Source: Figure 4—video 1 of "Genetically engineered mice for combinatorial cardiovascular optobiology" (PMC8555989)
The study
The authors build a set of mouse lines that each carry a light-activated effector or a fluorescent calcium sensor in a chosen cell type, mainly of the cardiovascular system, and test where the proteins are expressed and whether they work in living animals and isolated tissues.

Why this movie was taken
It is part of the basic description of one smooth muscle sensor line, Acta2BAC-RCaMP1.07. In it the red calcium sensor RCaMP1.07 (brighter when calcium rises) is placed under control of the Acta2 (alpha-actin 2) gene locus, chosen to target smooth muscle. The region filmed is the right atrium of the heart; the text describes the imaging as in vivo. Single panel, red channel only; the atrium is not outlined or labelled in the frames. No light-activated effector or experimental stimulus is mentioned. The yellow clock runs from 0 to about 4.19; its unit is not printed, but is probably seconds. No scale bar is given.

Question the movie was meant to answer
Does the red sensor signal in the right atrium change over time, where, and how does it relate to any movement of the tissue?

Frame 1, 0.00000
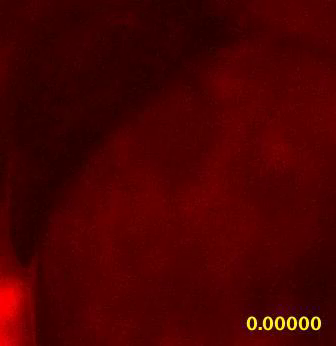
The right atrium is a thin-walled chamber that normally fires and contracts with each heartbeat. The sinoatrial node starts an action potential that spreads from myocyte to myocyte; calcium enters through L-type channels, triggers further release from the sarcoplasmic reticulum, drives shortening, and is then pumped back so the wall relaxes. In mice this cycle usually takes a few hundred milliseconds or less, so a clock in seconds would span many beats. Vascular smooth muscle also contracts on calcium, through calmodulin and myosin light-chain kinase, but typically more slowly. Acta2 should place RCaMP1.07 in smooth muscle, though smooth muscle actin is also made by embryonic cardiomyocytes until birth (PMC5715695), so some expression in heart muscle is possible. Fast, beat-locked flashes across the wall would favour myocytes; slow or vessel-confined changes would favour smooth muscle.

At this moment a broad, rounded tissue, probably ventricle, gives weak, patchy RCaMP1.07 signal. The darker crescent beside it is probably the thin-walled, blood-filled atrium at rest. One frame cannot separate resting calcium from sparse sensor or background fluorescence in either. A separate structure across a narrow cleft is much brighter, through higher calcium, more sensor or thicker tissue; its identity is unclear. With no reference channel, tissue movement could itself alter brightness.

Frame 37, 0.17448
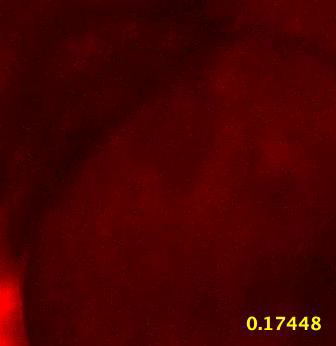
The probable ventricle is relaxing as RCaMP1.07 in it falls, while the atrium rests and then just begins to beat. The ventricular signal declines steadily by about 7%, and over the same time the edge facing the bright neighbour bulges outward and narrows what is visible of it. A slow decline joined to outward bulging suits the tail of a ventricular calcium transient, with the chamber re-lengthening and filling after a contraction before the recording began. Thinning of the wall, or blood returning and absorbing light, could also dim it. Its faint patches hardly shift, so the whole field is not sliding.

The atrial crescent stays dark and broad until 0.145, as expected if its myocytes hold calcium low in diastole. At 0.174 its outer wall has moved partway inward and a faint glow appears along it, about one-eighth of the way to a bright signal at most, so the atrium is probably starting to contract with its calcium already rising.

If the clock is in seconds, one atrial beat beginning only after 0.15 suggests a heart slower than the usual mouse rate.

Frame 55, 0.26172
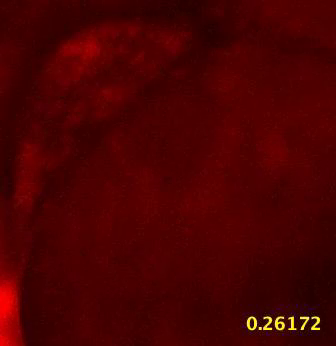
The right atrium has fired. The crescent-shaped lobe beside the probable ventricle goes from a faint glow to bright along its whole length within one clock step (by 0.204), is slightly brighter still at 0.233, and by 0.262 has faded to a patchy remnant. Near-simultaneous onset would suit an action potential crossing coupled myocytes faster than the sampling can resolve. RCaMP1.07 then reports calcium release and, as it dims, removal by SERCA and Na/Ca exchange, blurred by the sensor's own kinetics. If the clock is in seconds, under 0.1 s favours atrial myocytes over smooth muscle.

The lobe is narrow when first bright and broader at 0.233, as in contraction followed by re-lengthening. Compaction alone cannot explain the flash, because the lobe stays bright while widening.

The probable ventricle does not flash with the atrium; its weak signal keeps falling slowly, so it is still recovering from its earlier event. Its lower edge bulges a little further toward the bright neighbour as the atrium contracts, which atrial emptying into it would produce.

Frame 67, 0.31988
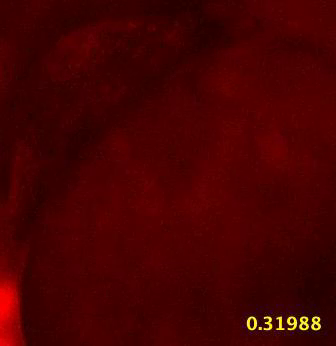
The atrial myocytes are finishing their calcium transient and returning to rest. RCaMP1.07 dims along the whole lobe in successive clock steps, at 0.291 and again at 0.320, until only faint patches remain. The brightest patch fades largely in place and the main lobe keeps its broad outline, so falling calcium explains the loss better than tissue leaving view. Most of the decay takes about 0.09 clock units after the brightest frame. If those are seconds, this is at or beyond the speed of such sensors: a related mApple-based sensor lets go of calcium with a time constant near 0.07 s at 37 °C in solution (PMC6422079). Stretch of the refilling wall therefore probably helps the dimming, alongside SERCA and Na/Ca exchange. The lingering patches may be thicker pectinate muscle or cells with more sensor.

The lobe's thin lower end narrows and shifts outward while the dark gap beside the probable ventricle widens, so neighbouring tissue is moving too. The ventricle's slow decline is almost over, and no new rise follows the atrial beat. The bright neighbour shows no beat-locked flash.

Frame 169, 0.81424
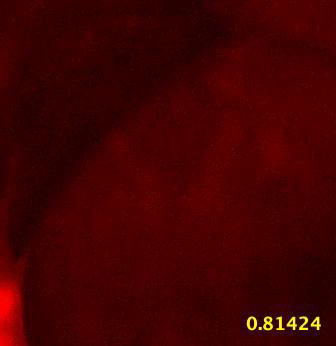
The atrium has finished its beat and is now resting with low calcium. RCaMP1.07 in the lobe is down to a ghost by 0.407, almost gone by 0.465, and stays low to 0.814, with only faint specks left. Calcium removal is thus fast at first, with a short tail that probably mixes the last SERCA and Na/Ca exchange with slow calcium release from the sensor. The lobe has not flashed again. Another transient as long as the first should have left some trace in the frames seen.

More than 0.6 units have therefore passed since the flash began. If these are seconds, the atrium is firing below about 100 per minute, far slower than a healthy mouse heart. Anaesthesia, cooling or a failing pacemaker could explain that, or the unit may be wrong.

The probable ventricle reaches its lowest signal by about 0.5 and stays there, well beyond a usual mouse atrioventricular delay. Its edge only eases slowly back from the bulge it made as the atrium contracted. Having dimmed from a higher level at the start, it probably can report calcium, so the atrial beat may not have been conducted to it. The bright neighbour shows no flash.

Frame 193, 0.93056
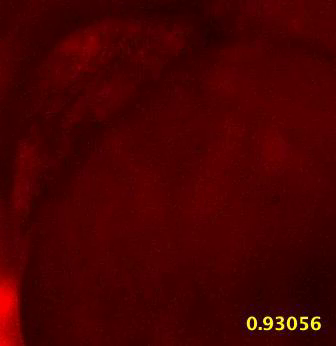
The right atrium has fired a second time, so its flashes recur like heartbeats. RCaMP1.07 glows faintly along the whole lobe at 0.843, peaks at 0.872, and has lost most of its signal by 0.931. No wavefront is resolved, as expected for well-coupled myocytes. Allowing for where the sampling caught each rise, the two beats begin about 0.67 clock units apart, or roughly 90 beats per minute if these are seconds: slow for a mouse.

Contraction shows more clearly this time. By 0.843 the wide dark chamber has already drawn in to a compact lobe, with most of the outer wall's movement done while the sensor is at less than half its peak; the lobe then brightens with only slight further narrowing and widens again as it fades. This weakens compaction as the cause of the flash. The late peak probably reflects sensor lag, since calcium must rise before the myocytes shorten.

The probable ventricle's signal stays flat throughout, so it does not answer this beat with a calcium rise. Its lower edge again bulges slightly toward the bright neighbour as the atrium contracts, and stays there while the atrium relaxes, as a quiet ventricle receiving atrial blood would do.

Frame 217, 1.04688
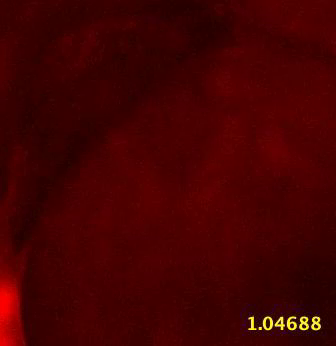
The atrial myocytes have cleared the calcium of the second beat, and the chamber wall is back near rest. RCaMP1.07 falls quickly by 0.960, then more slowly through 0.989 and 1.018, and is almost gone at 1.047, about 0.17 clock units after its peak. The first beat reached a similar faint ghost after the same delay, so the transient is reproducible, as expected if SERCA and Na/Ca exchange remove a similar load each time, with sensor unbinding stretching the tail.

The fade is uneven: the side facing the probable ventricle goes dark first, while the brightest outer patch lingers in place. That patch persisted last time too, so thicker muscle or more sensor explains it better than locally slower calcium removal.

As the lobe dims, the dark area beside the ventricle widens again and the thin lower strip shifts outward, which suits relaxation and refilling. Stretching of the wall may add to the dimming. The probable ventricle changes outline only slightly and shows no flash.

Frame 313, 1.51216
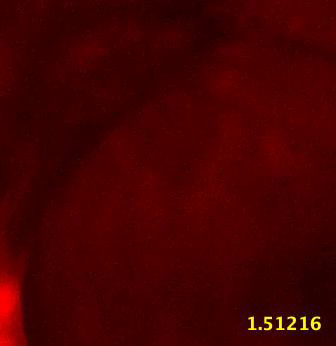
The atrium rests through most of this interval and then appears to begin a third beat. RCaMP1.07 loses the last trace of the previous transient by about 1.19, and the lobe stays dark through 1.425, so its myocytes hold calcium low throughout diastole. A beat like the first two would have left a visible tail in the frames seen.

By 1.512, faint patches have returned along the outer part of the lobe, and the dark area beside the probable ventricle has narrowed. The outer wall is about halfway in, with only about an eighth of the signal of earlier flashes. This is slightly earlier in the beat than the more fully drawn-in stage at 0.843. Compaction could add to this weak glow, but the same sequence led into the second flash. The myocytes have therefore probably released calcium already, with the sensor lagging behind shortening. The beat begins about 0.67 units after the last, which fits a regular, slow pacemaker rhythm.

The probable ventricle keeps its lowest signal and shifts its edge only slightly; neither it nor the bright neighbour flashes.

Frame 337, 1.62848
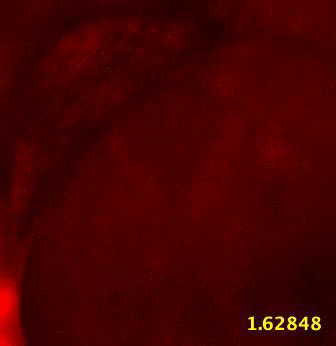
The atrium has fired its third beat, confirming that the weak glow at 1.512 was the start of a calcium transient. RCaMP1.07 is bright along the whole lobe by 1.541, with no resolved wavefront, stays bright at 1.570, and is mostly lost by 1.599. By 1.628, only faint patches remain. The first and third flashes become bright about 1.34 clock units apart, so two cycles average 0.67, or about 90 beats per minute if these are seconds. A slow but steady pacemaker probably drives them.

The lobe is narrowest at 1.541, then widens while its outer patch brightens further, so calcium, not compaction alone, must drive the signal. The wall finishes drawing in during the same step in which most of the brightening happens.

As the myocytes clear calcium and relax, the lobe spreads outward and the dark gap beside the probable ventricle reopens. The ventricle's lower edge bulges slightly toward the bright neighbour with the atrial contraction, as in the second beat, while its own signal stays flat. Neither it nor the neighbour shows a beat-locked flash.

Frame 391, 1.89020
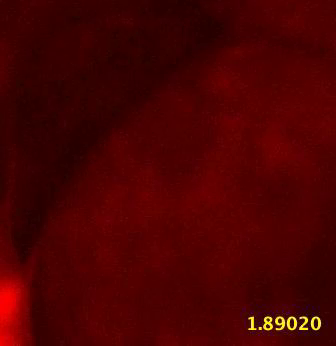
The probable ventricle starts its own beat while the atrium is in diastole. After 1.832 the weak RCaMP1.07 signal rises across the whole ventricle together, by about 13% at 1.890, and its patches stand out more. Its lower edge then draws back from the bright neighbour, which gains visible width. At 1.861 about a third of the brightening has come but only about a tenth of the retreat, so the signal leads the movement. That order suits a calcium transient in ventricular myocytes followed by contraction, and argues against wall thickening as the main cause. A change of focus or blood leaving the wall could still add to it.

The rise begins about 0.34 units after the atrial beat did, late for normal conduction in a mouse if these are seconds, and no such rise followed the first two atrial beats. The atrium and the tissue beyond it neither brighten nor shift clearly, which makes breathing unlikely.

The atrial myocytes meanwhile finish clearing their third load: RCaMP1.07 is patchy at 1.658, a ghost by 1.745 and essentially gone by 1.890, the same fast fall and slow tail as before.

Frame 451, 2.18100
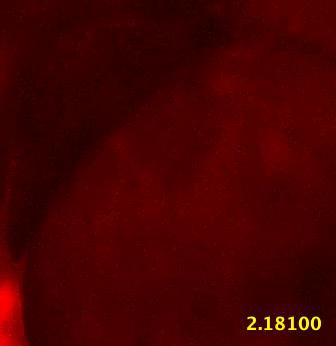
The probable ventricle completes its beat and relaxes while the atrium stays in diastole. RCaMP1.07 in the ventricle peaks near 1.92, about 16% above its resting level, and then falls slowly, losing half of the rise by about 2.10 and two-thirds by 2.181. Its lower edge is most withdrawn near 1.95, then bulges back toward the bright neighbour, and the interior patches dim and smooth out. A quick rise, a slower fall and a contraction that follows the signal fit a ventricular calcium transient with relaxation and refilling. The fall is several times slower than the atrial one; slower calcium handling, or contraction changing the amount of blood and muscle in view, could each contribute.

The ventricle was at the same point of decline when the recording began, so an earlier beat probably came about 2 units before this one, roughly three atrial cycles.

The atrial lobe stays dark, and its outer wall shows no clear drawing-in even at 2.181. The earlier spacing of about 0.67 units puts its next flash near 2.21, so its pacemaker cells are probably close to firing.

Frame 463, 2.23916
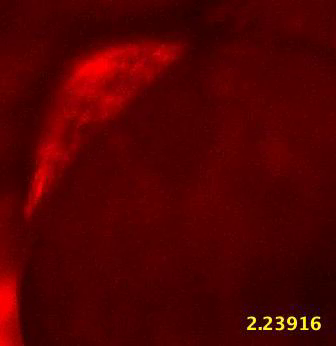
The right atrium has fired its fourth beat, almost exactly when the earlier spacing predicted. The myocytes go from relaxed at 2.181 to a drawn-in, faintly glowing lobe at 2.210, and RCaMP1.07 is bright along the whole lobe by 2.239. The four flashes first turn bright about 0.67, 0.67 and 0.70 clock units apart, or roughly 90 beats per minute if these are seconds, so a steady pacemaker remains the likely driver. The ventricular beat in between did not reset it.

Most of the inward movement occurs in the first clock step, while at least half of the brightening comes in the second, with little further change in outline. Compaction therefore cannot account for the flash; calcium release probably preceded shortening, with the sensor reporting it late.

The probable ventricle bulges further toward the bright neighbour as the atrium contracts, faster than during its own relaxation just before. The same small bulge came with the second and third atrial beats while the ventricle was quiet, so atrial emptying into it is a likely cause. Its RCaMP1.07 signal only continues its slow fall, and the neighbour shows no flash.

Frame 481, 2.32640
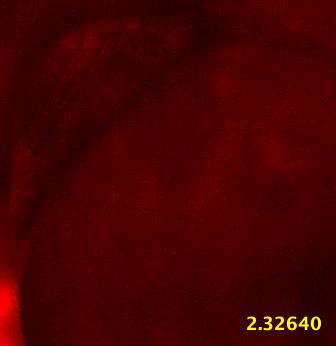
The atrial myocytes are clearing the calcium of their fourth beat while the chamber relaxes. RCaMP1.07 falls along the whole lobe by 2.268, is mostly lost by 2.297 and leaves only faint patches at 2.326. This matches the earlier beats, so SERCA and Na/Ca exchange probably remove a similar load each cycle. The outer wall and the thin lower strip again keep signal longest, supporting thicker muscle or more sensor there.

Relaxation overlaps this decline: the lobe already bulges outward at 2.268, then spreads further. Wall stretch must therefore share in the dimming, although so large a loss still points mainly to falling calcium.

A dark gap opens between the atrium and the probable ventricle, whose near edge is uncovered as the atrium moves away. The ventricle's own signal only finishes its slow fall, without a new rise or contraction after this atrial beat. Its lower edge holds the bulge it gained as the atrium emptied, and neither it nor the bright neighbour flashes.

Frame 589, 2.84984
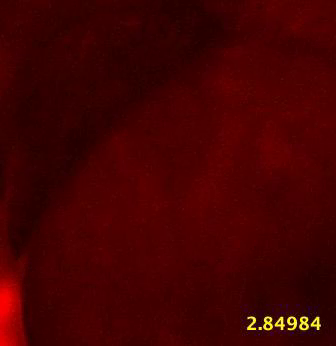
The atrium completes its fourth beat and stays in diastole, its myocytes holding calcium low until the pacemaker fires again. RCaMP1.07 leaves only a faint trace in the outer wall and lower strip at 2.414, is nearly gone by 2.501, and remains low to 2.850. With these gaps between frames, an extra beat like the earlier ones should have left a visible tail, so none probably occurred. The chamber stays dark and broad, as a relaxed, blood-filled atrium would, and shows no drawing-in yet. At the earlier spacing, the next flash is due near 2.91.

The probable ventricle settles to its lowest signal by about 2.6 and keeps almost the same outline, its lower edge only easing back from the bulge it made as the atrium emptied. The brightening and retreat seen about 0.35 units after the third flash began do not recur at the matching phase, around 2.54 to 2.59. The ventricle therefore does not follow each atrial beat: either most impulses fail to reach it or it keeps its own slower rhythm. The bright neighbour keeps a steady signal.

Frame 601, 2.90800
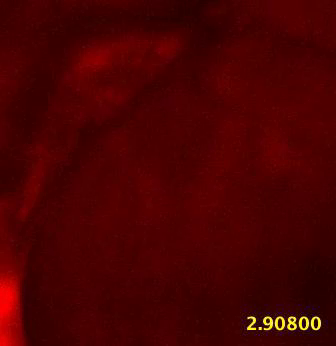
The right atrium is entering its fifth beat, on the schedule set by the earlier ones. Its myocytes are still at rest at 2.879, with the chamber broad and dark. By 2.908 RCaMP1.07 glows along the whole lobe, with no resolved wavefront, but at less than half the signal of earlier peaks. The matching dim stage of the fourth beat came at 2.210, about 0.70 clock units earlier, so the slow pacemaker rhythm is holding.

Shortening is again ahead of the sensor. Within one clock step the outer wall has made most of its usual inward movement, leaving a dark margin where the filled chamber had been, while the brightening is still partial. Calcium has probably already been released, with RCaMP1.07 reporting it late. The signal is strongest in the outer wall, the lobe's far tip and the lower strip, supporting fixed differences in muscle thickness or sensor.

The probable ventricle stays at its lowest signal and presses only slightly further toward the bright neighbour; neither flashes.

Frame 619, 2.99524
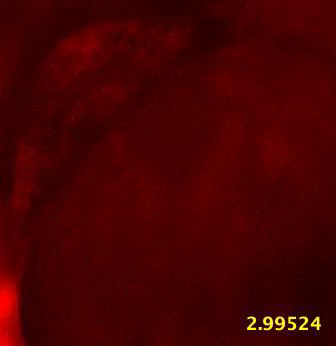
The atrial myocytes reach their fifth calcium peak and then relax. RCaMP1.07 brightens sharply along the whole lobe at 2.937, remains moderately bright at 2.966 and leaves only faint patches by 2.995. The dim, drawn-in or half-drawn-in stages at 0.843, 1.512, 2.210 and 2.908 are about 0.67 to 0.70 units apart, so the rhythm remains steady.

Most shortening again comes before most of the brightening, as a lagging sensor would produce. By 2.966 the outer wall is already bulging outward while the signal is still raised, so relaxation also runs ahead of the sensor's decline. Refilling and wall stretch probably add to the later dimming, alongside calcium removal by SERCA and Na/Ca exchange.

A dark gap reopens beside the probable ventricle, whose signal stays flat. Its lower edge has bulged slightly toward the bright neighbour with the atrial contraction, as in earlier beats, which fits passive filling. Neither it nor the neighbour flashes.

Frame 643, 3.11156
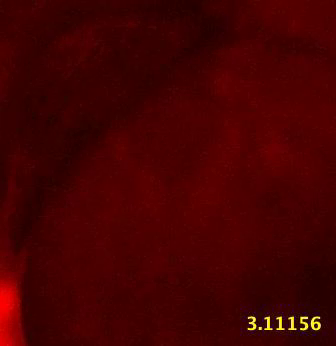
The atrial myocytes are clearing the last calcium of their fifth beat as the chamber returns to diastole. RCaMP1.07 falls most by 3.024, then fades more slowly to a ghost at 3.112, about 0.17 clock units after its peak. The second beat took the same time, so calcium handling looks reproducible, with no sign that the load is building up or running down over these beats. The inner side facing the probable ventricle empties first and the outer patch lingers in place, as before.

The thin lower strip shifts outward and fades, and the dark area beside the ventricle widens, so the chamber is probably refilling; thinning of its wall may add to the late dimming.

The probable ventricle stays at its lowest signal, with no new patchiness, so it does not contract in answer to this beat; its near edge looks clearer simply because the atrium moves off it. Its lower edge eases back slightly from the bulge made during atrial emptying, and neither it nor the bright neighbour flashes.

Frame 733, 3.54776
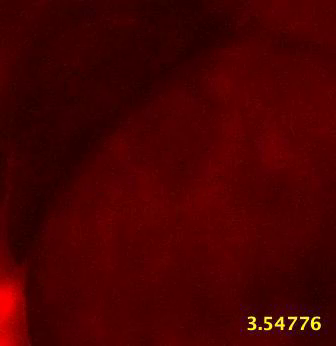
The atrium rests with low calcium while the probable ventricle beats again. RCaMP1.07 in the atrial lobe falls from ghost to almost nothing by 3.315, with no drawing-in or flash by 3.548; the next beat is due near 3.6.

The ventricular signal jumps at 3.344, before most of the movement, and peaks at 3.402 about 16% above rest, with its patches standing out more. The ventricle pulls back from both the atrium and the bright neighbour, then dims slowly and bulges partway back by 3.548. This repeats the event that began at 1.861 in size, speed and order, so it probably reports a ventricular calcium transient driving a contraction.

The two events begin about 1.48 units apart. This one starts roughly 0.08 units later after its atrial beat than the last, and the fourth atrial beat had none, so the ventricle is not following the atrium one to one. An escape rhythm after failed atrioventricular conduction fits best; in rats with complete block the ventricles likewise beat slowly while the atria keep a faster rate (PMC6502940). Occasional, very delayed conduction remains possible. Breathing fits less well, because the atrium does not shift with it.

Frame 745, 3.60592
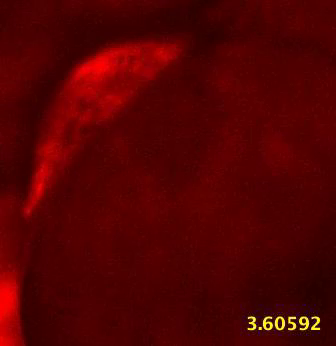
The atrial myocytes have fired their sixth beat, again on schedule. They are still relaxed at 3.548, form a drawn-in, faintly glowing lobe at 3.577, and by 3.606 RCaMP1.07 is bright along the whole lobe, with no resolved wavefront. Both the dim stage and the flash come about 0.67 clock units after their counterparts in the fifth beat. The ventricular beat in between did not reset the rhythm, so an independent atrial pacemaker remains the likely driver.

The outer wall moves further inward as the sensor brightens, so shortening continues into the flash. Compaction adds some signal, but too little for such a rise. Bright strands with dark gaps now fill the lobe, which suits a meshwork of pectinate muscle and favours myocytes over vessel smooth muscle.

The probable ventricle, still losing the signal of its own beat, bulges further toward the bright neighbour and meets the contracted lobe. Its relaxation was already under way, but the bulge quickens as the atrium contracts, so atrial emptying into it probably contributes. Neither starts a new flash.

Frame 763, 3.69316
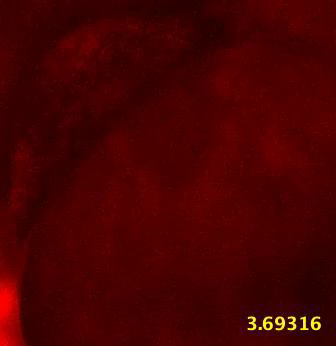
The atrial myocytes relax and clear the calcium of their sixth beat, with relaxation leading the sensor again. By 3.635 the outer wall has already sprung outward and the lobe has widened, yet RCaMP1.07 is still bright, especially in the outer patch. The steepest loss comes in the next clock step, and only faint patches remain at 3.693, about 0.09 units after the flash. Spreading of the wall contributes to the dimming, but so large a drop after much of the re-widening points mainly to calcium removal, reported late by the sensor.

The dark gap beside the probable ventricle reopens as the lower strip swings outward, uncovering the ventricle's near edge. The ventricle's own signal and patches keep fading from the beat that began at 3.344, so it is still relaxing and gives no new contraction to this atrial beat. Its lower edge stays bulged toward the bright neighbour, as after earlier atrial contractions, and the neighbour does not flash.

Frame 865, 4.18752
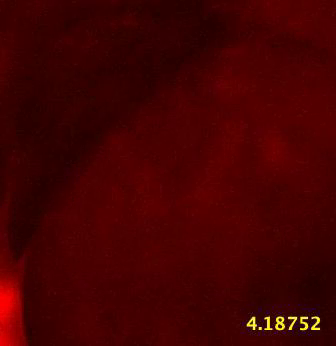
The atrium clears its sixth calcium load and ends the movie in diastole, filled and waiting for the pacemaker. RCaMP1.07 is a ghost by 3.780 and nearly gone by 3.926, then stays low to 4.188 with no drawing-in, as expected with the next flash due near 4.28. The lower strip moves outward and the dark gap deepens toward the bright neighbour, probably as the chamber refills and its wall stretches.

The probable ventricle finishes the slow decline of its last beat by about 4.0, and its lower edge draws back only slightly. No new brightening or large retreat like those that began at 1.861 and 3.344 follows the sixth atrial beat, again separating the ventricular rhythm from the atrial one.

Over six beats, the atrial wall flashes about every 0.68 clock units, each time with an inward movement, while the ventricle gives two much weaker, slower pulses of its own. Shared timing, speed and a strand-like pattern suggest RCaMP1.07 in atrial myocytes, and perhaps weakly in ventricular ones, despite the smooth muscle design, though cell identity needs a separate marker. The bright neighbour shows no clear flash of its own.

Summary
The right atrium beats as a coupled sheet: a pacemaker probably starts each action potential, calcium rises in the wall cells, the wall shortens, and calcium is then cleared so the chamber refills. The atrium did this six times. RCaMP1.07 turned bright along the whole lobe at about 0.20, 0.87, 1.54, 2.24, 2.94 and 3.61, or every 0.67 to 0.70 clock units (near 88 per minute if these are seconds). No wavefront was resolved. In several beats the wall drew in one clock step before the main brightening (0.843, 2.210, 2.908, 3.577). Most signal was lost within about 0.09 units and nearly all within 0.17 to 0.3, through calcium removal, sensor unbinding and probably some wall stretch. Between beats the lobe stayed dark and broad. The adjacent rounded tissue, probably ventricle, gave two weak, slow pulses of its own beginning at 1.861 and 3.344: it brightened throughout by about 16% within 0.09 units, drew back from its neighbour, then dimmed and bulged back over about 0.5. It was in the tail of such a pulse when the movie began. Its edge also bulged slightly with every atrial contraction, as if filled by it.

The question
Partly. The RCaMP1.07 signal clearly changes over time. The large, fast changes are in the crescent-shaped lobe, probably the atrial wall; small, slow ones occur in the probable ventricle. Each atrial flash accompanies inward movement and fades during or after relaxation; compare the fading lobe at 0.931 and 2.995 with the dark, filled chamber at 2.181 and 4.188. The lobe stays bright while widening at 0.233, 1.570 and 3.635, and the total signal summed over the lobe also rises many-fold, so compaction alone cannot make it. The movie does not establish how much of the brightness is calcium, because no reference channel corrects for movement, nor the true order of calcium and shortening, nor which cells carry the sensor. The anatomy is also my inference.

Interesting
1. Atrial myocytes may express this smooth muscle sensor. The fast, whole-lobe, beat-locked flashes and strand-like pattern at 3.606 suit them better than vessel smooth muscle, and cardiomyocytes make smooth muscle actin until birth (PMC5715695). Fairly confident. Stain sections for RCaMP with atrial myosin light chain and smooth muscle myosin.

2. The probable ventricle seems to beat on its own, slower than the atrium. Its pulses start 1.48 units apart, with an earlier one inferred about 2 units before; they follow some atrial beats by a late, changing delay and skip others, and the brightening leads the contraction. Atrioventricular block with an escape rhythm fits best; breathing is less likely because the atrium does not shift. Focus or blood content could make part of the brightening. Moderate confidence. Record ECG, respiration and temperature, and pause ventilation briefly.

3. Shortening seems to precede most of the atrial brightening, and relaxation to precede its decay, so sensor lag is probable. Yet if the clock is in seconds, the fall is faster than R-CaMP1.07 transients in cortical neurons (decay near 0.3 s, PMC5480891), so wall stretch, warmth or the clock unit may matter. Moderately confident, given coarse sampling. Image faster with a quicker dye or voltage indicator, and block contraction with blebbistatin to separate calcium from motion.

